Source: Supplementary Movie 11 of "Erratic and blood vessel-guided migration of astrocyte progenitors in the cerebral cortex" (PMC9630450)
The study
The authors label cells born in the ventricular zone of the embryonic mouse cortex by in utero electroporation, then use slice imaging, imaging in living embryos, lineage tracing and gene disruption to study how astrocyte progenitors behave and where they settle.

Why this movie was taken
Earlier observations came from cultured brain slices, so the authors imaged intact living embryos. Flt1-DsRed embryos were electroporated at E15 with a plasmid system (rDIO) that makes astrocyte progenitors express GFP, and filmed two days later (E17) by two-photon microscopy through a cranial window over the S1 region, with the embryo still connected to the anaesthetised mother. No gene is disrupted. Green: GFP, astrocyte progenitors. Magenta: DsRed, blood vessel endothelial cells. One merged panel, reconstructed from a range of depths. The arrow marks a GFP-positive cell. One frame per minute; printed clock in h:mm, 00:00 to 01:47. No scale bar in the frames.

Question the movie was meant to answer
What does the marked GFP-positive cell do over time in the intact brain, and how is it placed relative to the blood vessels?

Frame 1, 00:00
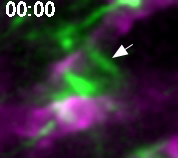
Late in cortical development, radial glia in the ventricular zone shift from producing mostly neurons to producing astrocyte progenitors, which must spread out through the cortex while its vascular network is still growing. Many newborn neurons climb radially along glial fibres. How astrocyte progenitors travel is less settled, and vessels are a plausible substrate because endothelial cells offer adhesive matrix and secreted cues. Here GFP reports progenitors descended from cells electroporated at E15, and DsRed, driven from the Flt1 locus, reports endothelium. Because the embryo stays connected to its mother, the tissue is uncut and circulation should persist, so this tests whether behaviour seen in slices also occurs in the intact brain.

At the start, the marked progenitor is a slender, faintly GFP-positive profile with no obvious thick branches. It lies in a gap between DsRed-positive segments, and any contact with a vessel is not clear. A much brighter, wedge-shaped GFP-positive cell sits nearby, pressed against a strongly DsRed-positive vessel, and other labelled processes run roughly parallel to endothelium. The marked cell's elongation would suit a migrating cell, but one frame cannot show movement or direction. Since several depths are merged, apparent overlap with a vessel does not by itself prove contact.

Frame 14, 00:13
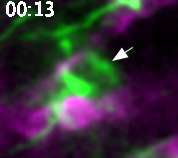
The marked progenitor is reshaping rather than travelling: over 13 minutes its straight, slender profile gradually thickens in the middle and bows, and its lower end curves toward the DsRed-positive endothelium beside the large vessel. Its middle has moved little relative to the bright wedge-shaped neighbour, so net migration is not evident yet. A migrating cell commonly redirects its leading process by local actin assembly before its soma follows, and the thickening could be cytoplasm or the soma moving into view. The curved end could therefore be exploring for a foothold on the vessel, but that is a guess, and no contact is resolved.

The wedge-shaped progenitor stays against its vessel with only slight changes in outline, so the two cells are not behaving alike. Other labelled processes and endothelial segments also appear more complete, which suggests a small depth shift; that could account for some of the marked cell's gain in GFP signal and width.

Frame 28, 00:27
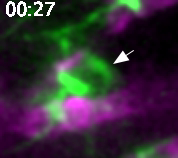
The marked progenitor stays in place and keeps remodelling, with no clear migration over these 14 minutes. Its body remains a bowed, GFP-positive crescent whose upper end lies beside the thin DsRed-positive segment. Around 00:18 its lower part is sharply bent and appears to run on as a faint GFP-positive thread toward the flank of the large vessel; by 00:27 that part has drawn slightly inward and fades into a faint arc. The cell's small displacement is less than a tenth of the large vessel's width, too little to call migration.

The crescent and the wedge-shaped cell border a dim, rounded space, perhaps an unlabelled cell or a weakly labelled vessel, and the marked cell could be bending around it. Turnover of actin in its lower process would allow such probing without moving the soma, but contact with endothelium is still unresolved.

The wedge-shaped progenitor keeps its width and its place against the large vessel, yet its body slips sideways by roughly an eighth of the vessel's width while the vessel stays put. It may be creeping over the endothelium, though a depth shift through an obliquely lying cell would look similar. Nearby long processes dim and break up together, so a focal shift may contribute to both cells' apparent changes.

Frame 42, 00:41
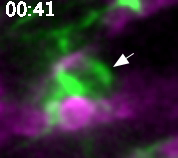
The marked progenitor goes through a spread-then-compact cycle and ends slightly nearer the large vessel. From about 00:29 to 00:36 its GFP-positive body broadens and becomes angular, with a faint extension reaching down around the dim space. By 00:39–00:41 it has condensed into a shorter, smoother crescent and most of that extension has faded. Its upper end has also drawn back from the thin DsRed-positive segment, which barely moved, so this small shift is less easily put down to tissue drift. Protrusion followed by actomyosin contraction could produce such a cycle within minutes, and this may be a first short step, but the displacement is under a cell length and could still be reshaping. Contact with endothelium remains unresolved.

The wedge-shaped progenitor stays at its vessel while its long axis steepens, leaving its lower end abutting the strongly DsRed-positive profile. Some fading of fine processes at 00:41 is shared across the field, so a focal shift may exaggerate the marked cell's loss of its extension.

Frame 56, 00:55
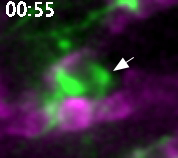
The marked progenitor is gathering its cytoplasm lower down and sending a process back toward the endothelium, which fits a repeated extend-and-pull cycle better than a single reshaping. Its GFP-positive crescent bulges outward by 00:46. The signal then concentrates in its lower half, and from about 00:51 a faint extension grows clearer below this compact body. By 00:53–00:55 it reaches the flank of the round vessel, at the notch with the adjoining DsRed-positive segment, while the cell's upper end fades. The cell's bulk sits slightly nearer that notch, whereas the wedge-shaped progenitor has barely shifted, so the small advance is probably real. A leading process that anchors while the rear contracts would draw the soma forward this way, but adhesion is a guess and apparent contact could be overlap in depth.

The wedge-shaped cell remains against the round vessel, whose DsRed is still strongest in a cap on the side facing it and shows no clear lumen. The neighbouring DsRed-positive segment becomes clearer, which could reflect a depth shift that also helps reveal the new process.

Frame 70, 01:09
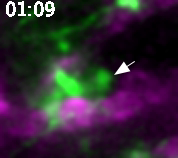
The marked progenitor rounds up its body, but its link to the endothelium is only lost from view for a while and is back by the end. Its GFP-positive crescent fills out by 00:57, becomes an upright oval from about 01:02 to 01:07, and is a small, rounded body by 01:09. The thin process to the vessel notch is still clear until about 00:59, blurs into a diffuse haze from 01:00 to 01:06, and reappears along the same path by 01:08–01:09. The process may have briefly lost tension or dipped out of focus, or a new one may have followed the old route. Cortical actomyosin tension would round the body. Rounding before mitosis is another possibility, but no division is visible.

The body sits less than a tenth of the round vessel's width lower, partly through drift, because a GFP-positive spot above it shifts about a third as far. The soma has therefore barely followed its process so far, but a process that is present again suits a paused extend-and-pull cycle better than complete withdrawal.

The adjacent DsRed-positive segment looks broader and closer to the cell, but a depth shift could explain that. The wedge-shaped progenitor slims yet stays at its vessel. From about 01:02 a compact GFP-positive spot also appears over the round vessel, on its far side from the marked cell, perhaps a process of the wedge-shaped cell.

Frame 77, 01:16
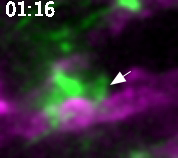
The marked progenitor now moves its bulk down the process toward the vessel, its fastest step so far. Its body stays compact until about 01:11, when the process just ahead of it swells with GFP. Over the next few minutes body and swelling merge into one elongated profile and the brightest GFP passes from the upper part to the lower part. By 01:16 it lies about half the round vessel's width closer, with the lower end at the endothelial edge in the notch between the round vessel and the adjoining DsRed-positive segment. The round vessel, the wedge-shaped progenitor and the GFP-positive spot above barely move, so drift does not explain the shift.

In migrating neurons, the leading process commonly swells near the soma before the cell body translocates, pulled by microtubule motors and pushed or pulled by actomyosin (PMC7490296). The order seen here looks alike and may reflect similar machinery, but neither the nucleus nor any motor is labelled. Adhesion to vessel matrix could hold the front, though that is also unseen.

Re-elongation without division argues against mitotic rounding; the rounded phase was more probably a pause. The advance is about the length of the compact body. The adjoining vessel sharpens and the marked cell dims together, so a depth change could contribute, and the apparent contact remains unproven.

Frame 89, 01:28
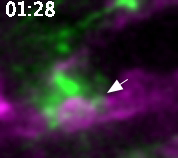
The marked progenitor settles its bulk into the notch between the two vessel profiles and creeps deeper along the round vessel's flank, thinning behind as it goes. From 01:16 to about 01:22, its middle fades and its GFP separates into a small upper spot and a patch beside the DsRed-positive endothelium. The patch does not stop there: by 01:28 it has slid about a quarter of the round vessel's width along that vessel's edge and become elongated along it, while the upper spot stays put until about 01:26 and has faded by 01:28. The wedge-shaped neighbour barely moves, so drift is an unlikely cause.

This suits a rear that stretches and empties as contraction pushes cytoplasm into an anchored front, the upper spot perhaps being a trailing remnant. It supports extend-and-pull more than simple probing, since the bulk has not sprung back, and movement along the flank is what a cell using the vessel surface would show. The spot could instead be a separate process, and its small size and fading give no clear sign of division.

A darker gap opens between the two DsRed-positive profiles by 01:22, where the patch sits, perhaps through a change in depth. The patch is dimmer and smaller than the earlier body, so part of the cell may have left the imaged depths. A perivascular position is plausible, but not certain.

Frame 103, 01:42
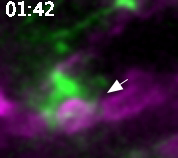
The marked progenitor makes no further clear advance; what remains of its GFP signal stays at the endothelium and fades. The patch in the notch shrinks from about 01:33, and by 01:42 it is a thin, pale haze along the near edge of the round DsRed-positive vessel. A cell flattening onto the vessel wall, or slipping past it into deeper tissue, would look like this. So would focus drift, which is likely contributing because the outline of the adjoining DsRed-positive segment and its gap from the round vessel also change over these minutes.

The small upper GFP-positive spot is clear again by about 01:35 and has not moved, so my reading of it as an emptying rear is weakened: it may be a stable process or another cell. That leaves the transfer of the bulk intact, because GFP was seen passing continuously from the rounded body into the notch.

The wedge-shaped progenitor stays by its vessel, bright and nearly unchanged, so general bleaching is a poor explanation for the marked cell's loss of signal.

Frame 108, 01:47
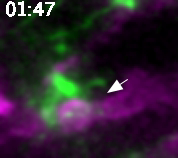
The marked progenitor ends with almost no GFP left at the vessel, as the haze on the near edge of the round DsRed-positive vessel fades steadily. The faint speck still visible at 01:47, between the round vessel and the adjoining segment, is probably not its remnant, because a similar small GFP-positive speck has been there since the first frames. The cell may have slipped deeper or flattened against endothelium, but leaving the imaged depths would look the same.

Meanwhile the small upper GFP-positive spot brightens from about 01:44 and lengthens into a thin, curved process reaching back toward the wedge-shaped progenitor. This further weakens my reading of it as an emptying rear; it could be a process of the marked cell, a branch of its neighbour, or a fibre coming into focus.

Over the whole movie, the marked progenitor reshapes for over an hour with a slow, partly uncertain drift toward endothelium, then moves its bulk to the vessel notch within minutes and creeps along the flank before fading. Its neighbour stays beside a vessel throughout. That fits halting motility that brings a progenitor to a perivascular position in the intact brain, but proves neither vessel guidance nor adhesion.

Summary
In late cortical development, astrocyte progenitors disperse through tissue still being vascularised. They probably move by extending actin-rich processes and contracting the rear, though neither was labelled. In this intact embryo, the GFP-positive marked progenitor began as a slender profile in a gap between DsRed-positive vessels (00:00) and bowed into a crescent by 00:27. It spread and compacted (00:29–00:41), reached a faint process to the flank of the round vessel (00:51–00:59), and rounded up by 01:09 without dividing. The process blurred at 01:00–01:06 but was visible on the same path by 01:08–01:09. At 01:11 it swelled just ahead of the body, and by 01:16 the cell's bulk had moved about half the round vessel's width into the notch between that vessel and the adjoining segment. The remaining GFP then slid another quarter of the vessel's width along the flank by 01:28, and faded almost completely by 01:47. The neighbour stayed against the round vessel throughout, though its body slipped sideways by about a third of that vessel's width, mostly in the first 40 minutes and perhaps partly through drift.

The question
The movie answers this partly. The marked progenitor repeatedly changes shape and approaches the vessel at two speeds. For the first 69 minutes it also shifts about half the round vessel's width toward it, but some of this is uncertain, since a vessel farther away shifted similarly by 00:41. The step from 01:11 to 01:16 covers about the same distance in five minutes while the round vessel and neighbour stay still, so it is the firmest evidence of movement. Process first, swelling next, body last is the order known for saltatory migration of neurons (PMC7490296). Its path is halting and mostly across the gap to the vessel, with only a short stretch along the flank (01:16–01:28). Its position then is plausibly perivascular, but merged depths prevent proof of contact. Its final fate is unclear: by 01:47 it could have flattened, moved deeper or left the imaged depths. One cell cannot show that vessels guide migration.

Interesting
First, the progenitor rounds up (01:02–01:09) and then moves along what looks like an existing process rather than a new direction. This could be a pause in which tension builds before the soma is released. I am moderately sure of the sequence, less of its cause. Full-depth imaging with F-actin, myosin and nuclear reporters, plus acute myosin inhibition, would test it.

Second, the wedge-shaped progenitor stays against the round vessel, and a compact GFP-positive spot appears over that vessel from about 01:02 and persists. It may be laying a process on the vessel, an early forerunner of an endfoot perhaps. Its continued association is clear; attachment and ownership of the spot are not. Aquaporin-4 would be a poor test at this age, since in mouse neocortex it is not detected around capillaries at birth (PMC4481305); longer filming, then laminin staining and electron microscopy, would help more.

Third, a thin curved GFP-positive process appears between the neighbour and the marked cell's former position (01:44–01:47). It could be a new branch and possible contact between progenitors, or a fibre entering focus. My confidence is low. Multicolour sparse labelling with separate depth planes would identify its owner.

